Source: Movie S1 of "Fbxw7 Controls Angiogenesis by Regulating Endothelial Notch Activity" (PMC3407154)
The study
The authors ask what the ubiquitin ligase component Fbxw7 does in growing blood vessels and whether Notch is involved. They use mutant mouse retinas, cultured human endothelial cells, and zebrafish embryos injected with antisense morpholinos (MO) that reduce fbxw7 expression.

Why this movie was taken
It is the control for a matching film of an fbxw7 morpholino embryo. It is a live time-lapse of the trunk of a Tg(kdrl:EGFP)s843 embryo injected at the one- to two-cell stage with standard control morpholino (label: 3.34ng Ctr MO). The transgene puts green fluorescent protein in endothelial cells, shown here as white on black. Single panel; embryo mounted in agarose with tricaine to prevent movement. The printed label gives 19.5 - 34 hpf (hours post fertilization), but the caption says 19 to 42 hpf; which is right is unsure. Frame interval not stated; no scale bar. The printed labels shift position between the first and last frames, so the picture itself has been moved.

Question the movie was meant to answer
How do the intersegmental vessels of the trunk behave over this period in a control embryo?

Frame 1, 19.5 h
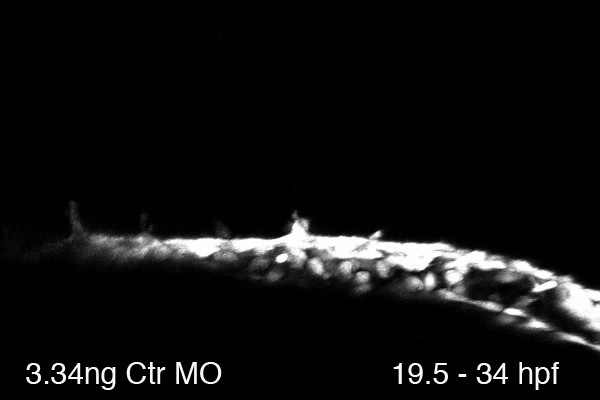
The trunk's first blood vessels are switching from assembly to sprouting. The kdrl reporter marks endothelial cells and their precursors, which have already gathered along the midline into an axial cord, the forming dorsal aorta with venous precursors beneath it. In zebrafish generally, somite-derived Vegfa draws endothelial cells dorsally out of the aorta at the boundaries between somites. A tip cell leads with filopodia and stalk cells follow; Dll4-Notch signalling limits how many cells take the tip role and how actively they migrate and divide. Fbxw7 helps target active Notch for degradation, so losing it should raise Notch activity and restrain sprouting. This control embryo, with Fbxw7 presumably intact, sets the normal pace for that comparison.

Intersegmental vessel growth has just begun: about five short, spaced sprouts rise from the dorsal edge of the cord, the brightest ending in fine projections, and none has reached the dorsal trunk. The longest lies at one end and no clear sprouts appear at the other, which fits the usual head-to-tail order and suggests the unsprouted end is toward the tail. There, elongated cells border and cross dark spaces, so the vessel network is still being assembled. The rounded cells below the cord are probably venous or blood precursors; the reporter alone cannot distinguish them.

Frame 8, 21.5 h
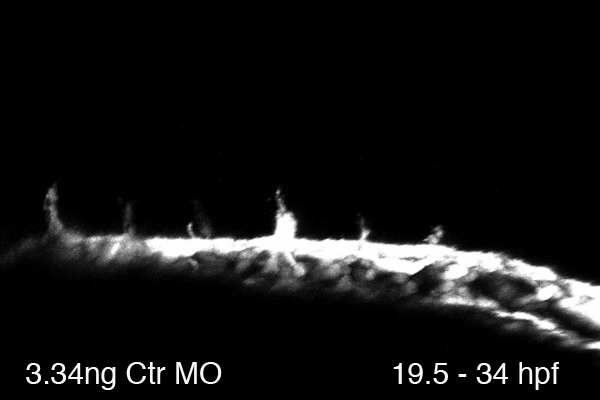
The aorta's endothelial cells are extending sprouts by repeated probing, and sprouting is spreading tailward. The brightest sprout first broadens into a blunt column, then in the last 40 minutes or so sends up a thin, ragged leading process that roughly doubles its height. That order suggests a cell body moving out of the aorta before its protrusions advance, with Vegfa probably steering them dorsally. The head-ward sprout lengthens more modestly.

The next sprout tailward shows that early protrusions are not commitments: it shrinks back to the cord by about 20.1 h, stays nearly absent for roughly an hour, then regrows at the same site as a slender process. The fixed site fits a local cue at a somite boundary; why it stalled is unclear, though competition for the tip role through Dll4-Notch is possible. Beyond it, a new sprout appears and thickens, supporting the head-to-tail order. Two faint neighbouring processes further head-ward may be a left-right pair. All sprouts remain unconnected dorsally.

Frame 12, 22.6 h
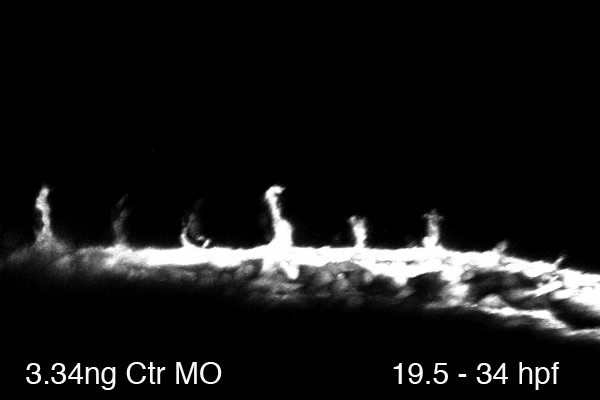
Sprouting has spread further tailward, while the established sprouts move from thin probing to more substantial extension. The brightest sprout lengthens only modestly, but its ragged leading process thickens and becomes continuous as its base narrows slightly. This supports the cell body or its cytoplasm moving up behind the protrusions. By 22.6 h its tip, after leaning headward, bends sharply tailward. In zebrafish, vessels following the chevron-shaped somite boundary turn this way near the horizontal myoseptum, so the tip may be tracking that boundary, although brief lateral probing would look similar.

The sprout that had retracted does not collapse again: it thickens and ends in a branched tip. The next one tailward nearly doubles in height and overtakes it, so start order does not fix the pace. Two small new sprouts appear beyond, extending the head-to-tail wave.

Around the possible left-right pair, one process lengthens while a short, hooked protrusion emerges but stays near the cord, perhaps a losing competitor. No sprouts have joined dorsally.

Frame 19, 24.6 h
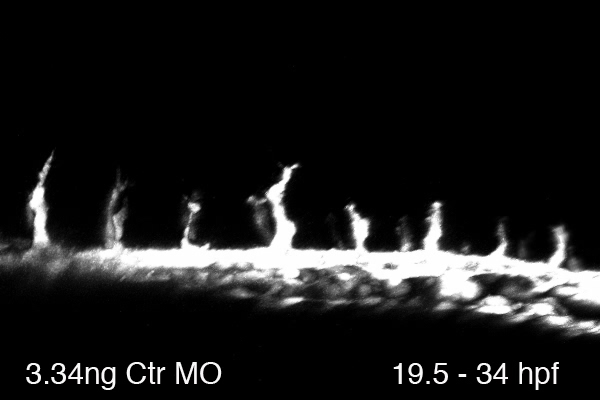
The leading sprouts are now turning along what is probably the somite boundary. The brightest barely lengthens for about an hour, then from 24.0 h its tip cell drives a new process dorsally and tailward, leaving a lasting kink at mid-height. The head-ward sprout's pointed tip slants the same way. This favours boundary tracking over brief lateral probing, and a pause to reorient is a plausible reason for the stall.

From about 23.5 h, fainter sprouts emerge at a similar head-ward offset from several bright ones. That regular pairing suggests the opposite side's vessels seen obliquely, rather than extra tips escaping Notch restraint.

Tailward, the two newest sprouts become upright columns, the last now taller and thicker than its neighbour, so local pace again departs from start order. The hooked protrusion dwindles to a stub while its neighbour gains a bulbous tip, consistent with a losing branch. Below the cord, elongated ventral cells become more clumped, perhaps as the vein remodels. No dorsal connections have formed.

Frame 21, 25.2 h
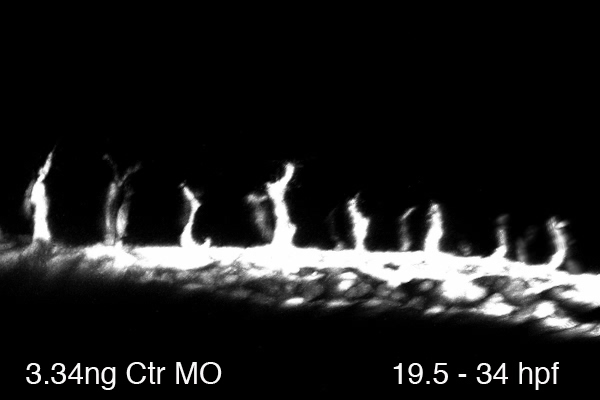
The endothelial sprouts are mostly exploring at their tips, with growth now led by vessels that were behind. The brightest sprout and the tallest head-ward one gain almost no net height, so their advance has slowed again after turning.

The sprout that outlasted its hooked neighbour reaches up and headward from its bulbous tip, mostly after 24.9 h, while the hook remains a stub. Its headward lean need not contradict boundary tracking: the brightest vessel leaned the same way below its kink, as expected along the ventral arm of a chevron. If so, this tip should next turn tailward.

The largest gain is in the segment next to the tallest head-ward sprout. Two faint stems stand there, probably a left-right pair. The taller one forks into two processes that splay in opposite directions and gains more than a quarter in height, while its partner stays low. The split appears to arise from one stem, so its tip cell is probably sampling alternative paths. The most tailward sprout's tip also splits into two short prongs. Faint companions of the tailward sprouts lengthen too, probably the opposite side keeping pace. No sprouts have joined dorsally.

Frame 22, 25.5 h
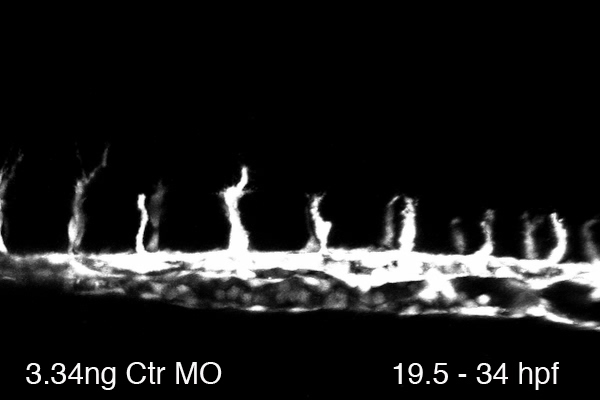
The main change is in the view, which turns and moves tailward, and it clarifies the vessel anatomy. The tallest head-ward sprout now lies almost outside the field, so the next segment's pair is the most head-ward one seen whole. Several faint companions shift tailward relative to their bright partners: the brightest sprout now nearly covers its companion, whose dim edge still shows on the headward side, while the sprout with the hooked neighbour shows one on its tailward side. Such coordinated parallax strongly supports opposite-side vessels at different depth over extra tip cells.

Small height differences are therefore unreliable. The brightest sprout keeps its kink and height, with fine lateral projections at the bend, probably filopodia still sampling. Its neighbour with the predicted tailward turn now looks upright, so that headward lean was probably partly perspective; its hook is no longer distinct. The head-ward pair overlaps into one stem but retains the splayed dorsal processes.

Below the aorta, thin bright walls enclose a darker space containing dim, rounded cells. This looks like the forming vein with blood cells inside, so the earlier "clumping" may have been oblique viewing. Circulation cannot be judged, and no sprouts have joined dorsally.

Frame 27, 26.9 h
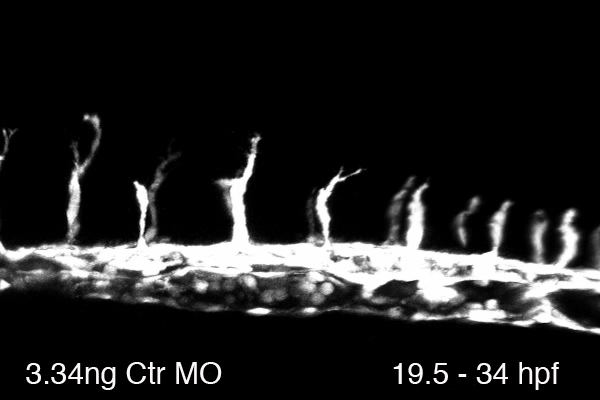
The sprouts resume their dorsal climb, and most now turn tailward in succession, as expected if each tip cell meets the same path change at the somite boundary. The brightest sprout extends above its lasting kink, mainly after 26.0 h. A dimmer spur points headward at the bend and continues into the dim edge beside the stem, so it is probably the tip of the opposite-side companion, still only at kink level. The tailward neighbour swings over from about 26.3 h and ends in a thin fork. More tailward, bright vessels and faint companions lean the same way, which slight tilting alone would not explain.

The sprout that outlasted the hook stays short, while its opposite-side companion sends a slender process dorsally and tailward. Left and right vessels can therefore advance unequally, even under presumably similar cues.

In the head-ward pair, the longer process makes the fastest climb, nearly all of it by 26.0 h, and is now the most dorsal; its thickened tip then curls headward. This may begin the turn that in zebrafish precedes dorsal vessel joining, but could still be probing, and no connection is visible. Below the tailward aorta, a hazy strand between dark spaces becomes a defined endothelial bridge, consistent with continued venous remodelling.

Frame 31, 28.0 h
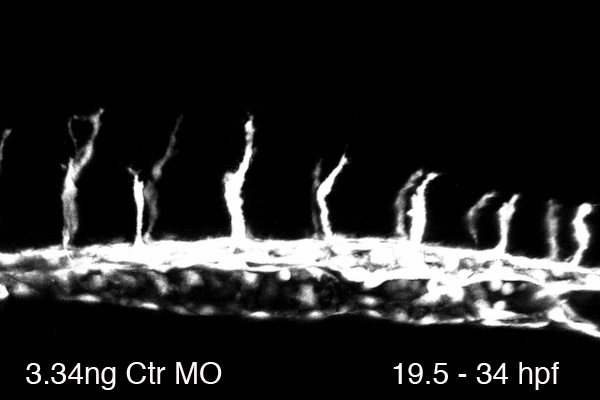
The tip cells are now choosing among their protrusions, and those that persist carry the sprouts further dorsally. The brightest sprout's main process lengthens. The dim spur at its bend, probably its opposite-side companion's, shortens by about 27.5 h and is gone by 27.7 h, leaving a rounded shoulder. Its tailward neighbour's fork resolves into one dorsal-tailward process, so that fork was probing rather than a lasting branch. The short sprout gains only fine tip projections, while its opposite-side companion extends well beyond it.

In the head-ward pair, the dimmer, taller vessel closes a loop on itself. From about 27.5 h its headward process meets a thin dorsal branch that leaves the same stem, and the enclosed gap persists. The brighter partner ends separately, as a short tip beside the base of the loop, so this is probably contact between branches of one vessel rather than a left-right joining; depth overlap remains possible. The main tip continues tailward, so the earlier curl was a side branch.

Within the forming vein, rounded cells disperse and rearrange between frames, suggesting free blood cells, possibly as flow begins. Tailward, several appear beneath the aortic floor; whether they left its wall or drifted there is unclear.

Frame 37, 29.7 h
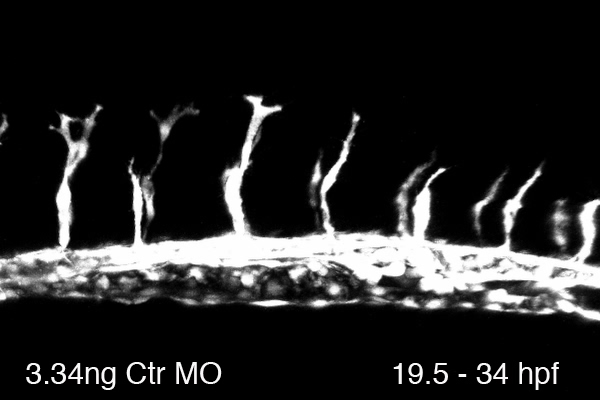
The leading tip cells have reached a level where they stop climbing and branch along the body axis, the start of the step that in zebrafish builds the dorsal longitudinal anastomotic vessel. The brightest sprout's tip broadens by about 28.6 h, then spreads headward and tailward into a T. The short sprout's opposite-side companion forks similarly at nearly the same height, and the head-ward pair adds headward processes while its loop thickens. Branching at a shared level suggests a positional cue near the neural tube roof rather than random probing. No neighbouring segments have joined.

The forked companion's stem thins between two thicker regions, probably a tip cell pulling ahead of a following cell. Its short partner still lags. Tailward, sprouts remain unforked but lengthen along the dorsal-tailward slant, keeping the head-to-tail order.

Rounded cells beneath the tailward aortic floor are gone by 28.3 h, favouring loose, drifting cells over attached ones. The venous space looks flatter, though slight tilting could contribute.

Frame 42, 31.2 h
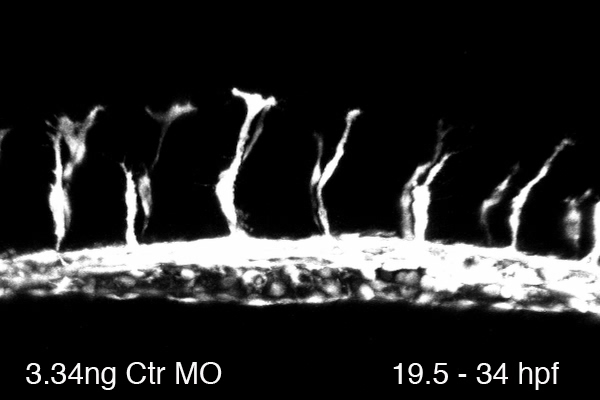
The leading and lagging sprouts are now in different phases: the leaders hold their dorsal level and consolidate, while tailward tip cells keep climbing. The brightest sprout's T thickens with little net spread, and its opposite-side companion climbs to near the tailward arm by 31.2 h; contact or overlap cannot be separated. The short sprout stays short, and its companion still hangs by a thin stem.

A tilt around 30.3 h separates the head-ward pair into a bright, upright near vessel and a dimmer forked one. The loop moves with the dimmer vessel, which supports its being formed by that vessel's own branches. Its gap then closes, while the near vessel, until now the shorter of the two, extends upward beside it.

Tailward, one sprout lengthens steadily along the slant, beyond what tilt explains. In the segment headward of it, the faint companion outclimbs its bright partner and begins to fork by 31.2 h, so the opposite side can lead here too. Rounded cells keep rearranging within the forming vein, so they remain mobile, but flow cannot be judged. No neighbouring segments have joined.

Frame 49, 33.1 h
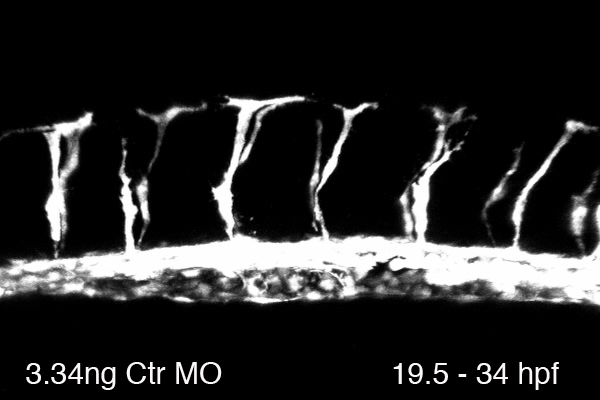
The tip cells are now bridging between segments, starting the dorsal longitudinal anastomotic vessel. From the dorsal end of the head-ward pair, a process grows headward toward one entering from beyond the field. A clear gap still separates them at 32.0 h, broken specks lie across it by 32.6-32.9 h, and a thin continuous strand first spans it at 33.1 h. This is probably the movie's first link between neighbouring segments, although overlap at different depths remains possible and a single frame cannot show that it is stable.

The brightest sprout's T, after holding steady, spreads along the axis, mostly tailward, and its companion now curves into that arm. Its tailward neighbour forks from about 32.9 h, and their facing arms are separated by only a narrow gap. The next segment's faint companion broadens into a branched crown near this level, and the long slanted sprout beyond it turns tailward. This order extends the head-to-tail wave and supports a shared dorsal cue.

The short sprout finally recovers: after about 32.0 h its branched tip resolves into one slender process that adds roughly a quarter to its height, so its long stall was a delay rather than lost ability. Its companion's stem stays thin but intact. Whether any of these vessels has a lumen cannot be judged.

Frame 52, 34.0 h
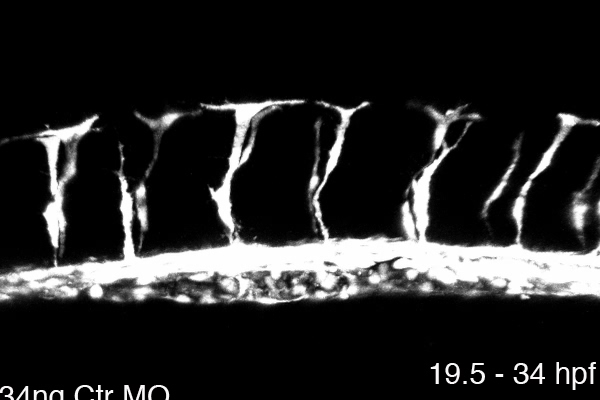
The tip cells now mainly extend along the body axis, closing the gaps between segments by repeated advance and withdrawal. The brightest sprout's headward arm first falls short of the forked companion next door, then from 33.7 h lengthens until its thin end reaches that companion's tailward arm at 34.0 h. Because these vessels probably lie on opposite sides, and the first dorsal joins in zebrafish are between same-side neighbours (PMC8977097), this may be overlap rather than joining. Tailward, the other arm and its neighbour's facing arm come together at 33.7 h but show a small gap again at 34.0 h, so no lasting link is established. The first head-ward strand looks broken at 33.4 h, then is nearly continuous and thicker at 33.7 and 34.0 h, which suggests a young contact being reinforced, although dim signal alone could make the break.

Further tailward, the near vessel's slender process becomes more continuous up to its companion's fork. The short sprout's main process gains no height relative to the aorta, so its recovery has stalled again.

In the forming vein, rounded cells still change shape and place. One bright cell seen at 33.7 h is hardly displaced at 34.0 h, but two frames about 17 minutes apart cannot show whether blood flows. The control thus ends with most sprouts at the dorsal level, but the anastomotic vessel still incomplete.

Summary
Endothelial cells leave the dorsal aorta as sprouts, each probably led by a tip cell. In zebrafish, Vegfa draws these cells dorsally while Dll4-Notch limits how many lead. At 19.5 h about five short sprouts rise from the cord, and later ones appear progressively tailward. Tip cells probe, stall and sometimes retract before cell bodies thicken behind them. From about 24 to 27 h most sprouts bend tailward in succession, probably along somite boundaries. By 28.6-29.7 h the leaders stop climbing and branch along the body axis at a shared level, suggesting a dorsal positional cue. Tailward sprouts reach this level later. At 33.1 h a thin strand first spans two neighbouring segments; it looks broken at 33.4 h and is nearly continuous again by 34.0 h. Other gaps have narrowed, so the dorsal longitudinal vessel is begun but incomplete. Below the aorta, the forming vein becomes a walled space in which rounded cells, probably blood cells, rearrange. Times depend on the printed range, which the caption disputes. Sprouting near 20 hpf (PMC5363618) and first dorsal joining at about 30-32 hpf (PMC8977097) in other work fit an end at 34 h better than 42 h.

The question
The movie answers this clearly for vessel form and sequence, but only partly for pace and function. In this control, intersegmental vessels sprout (19.5 h), lengthen head-to-tail (24.6 h), turn tailward (26.9 h), fork dorsally (29.7 h) and extend toward one another along the axis (34.0 h). Individual progress is uneven: the short sprout and at least two faint companions still lack dorsal arms at the end. The single view cannot always separate contact from left-right overlap, and it does not establish lumens or flow. Without a scale bar or a certain clock, speeds are unreliable. In the matching fbxw7 film, with the same printed range, sprouts start but stay short, with no dorsal T-shaped arms by its end. One embryo of each kind sets up the comparison; this control alone cannot show what Fbxw7 or Notch does.

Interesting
1. Left and right vessels of a segment can progress unequally. One sprout stays short after 26.9 h while its probable companion forks by 29.7 h, and in the head-ward pair the dimmer vessel nears the dorsal level by 26.0 h while its partner climbs only from about 30.3 h. Elsewhere the bright vessel leads, so neither side is always ahead. Tip cells may differ in Notch activity or guidance response. I am fairly sure of the inequality, unsure of the cause. Three-dimensional imaging with a Notch reporter would test it.

2. One sprout retracts by about 20.1 h and regrows at the same site about an hour later. The site may keep a local cue, or the same cell may stay primed. I am confident of the sequence, not the mechanism. Single-cell tracking, with local Vegfa inhibition during the pause, could separate these.

3. The forked companion's stem stays very thin between thicker regions from 29.7 to 34.0 h. In other embryos the tip cell usually divides at the horizontal myoseptum and one daughter goes on dorsally (PMC5363618), so the thin part may join such daughters. I am moderately sure of the thinning; dim signal or depth could mimic it. Nuclear and junction reporters would test it.

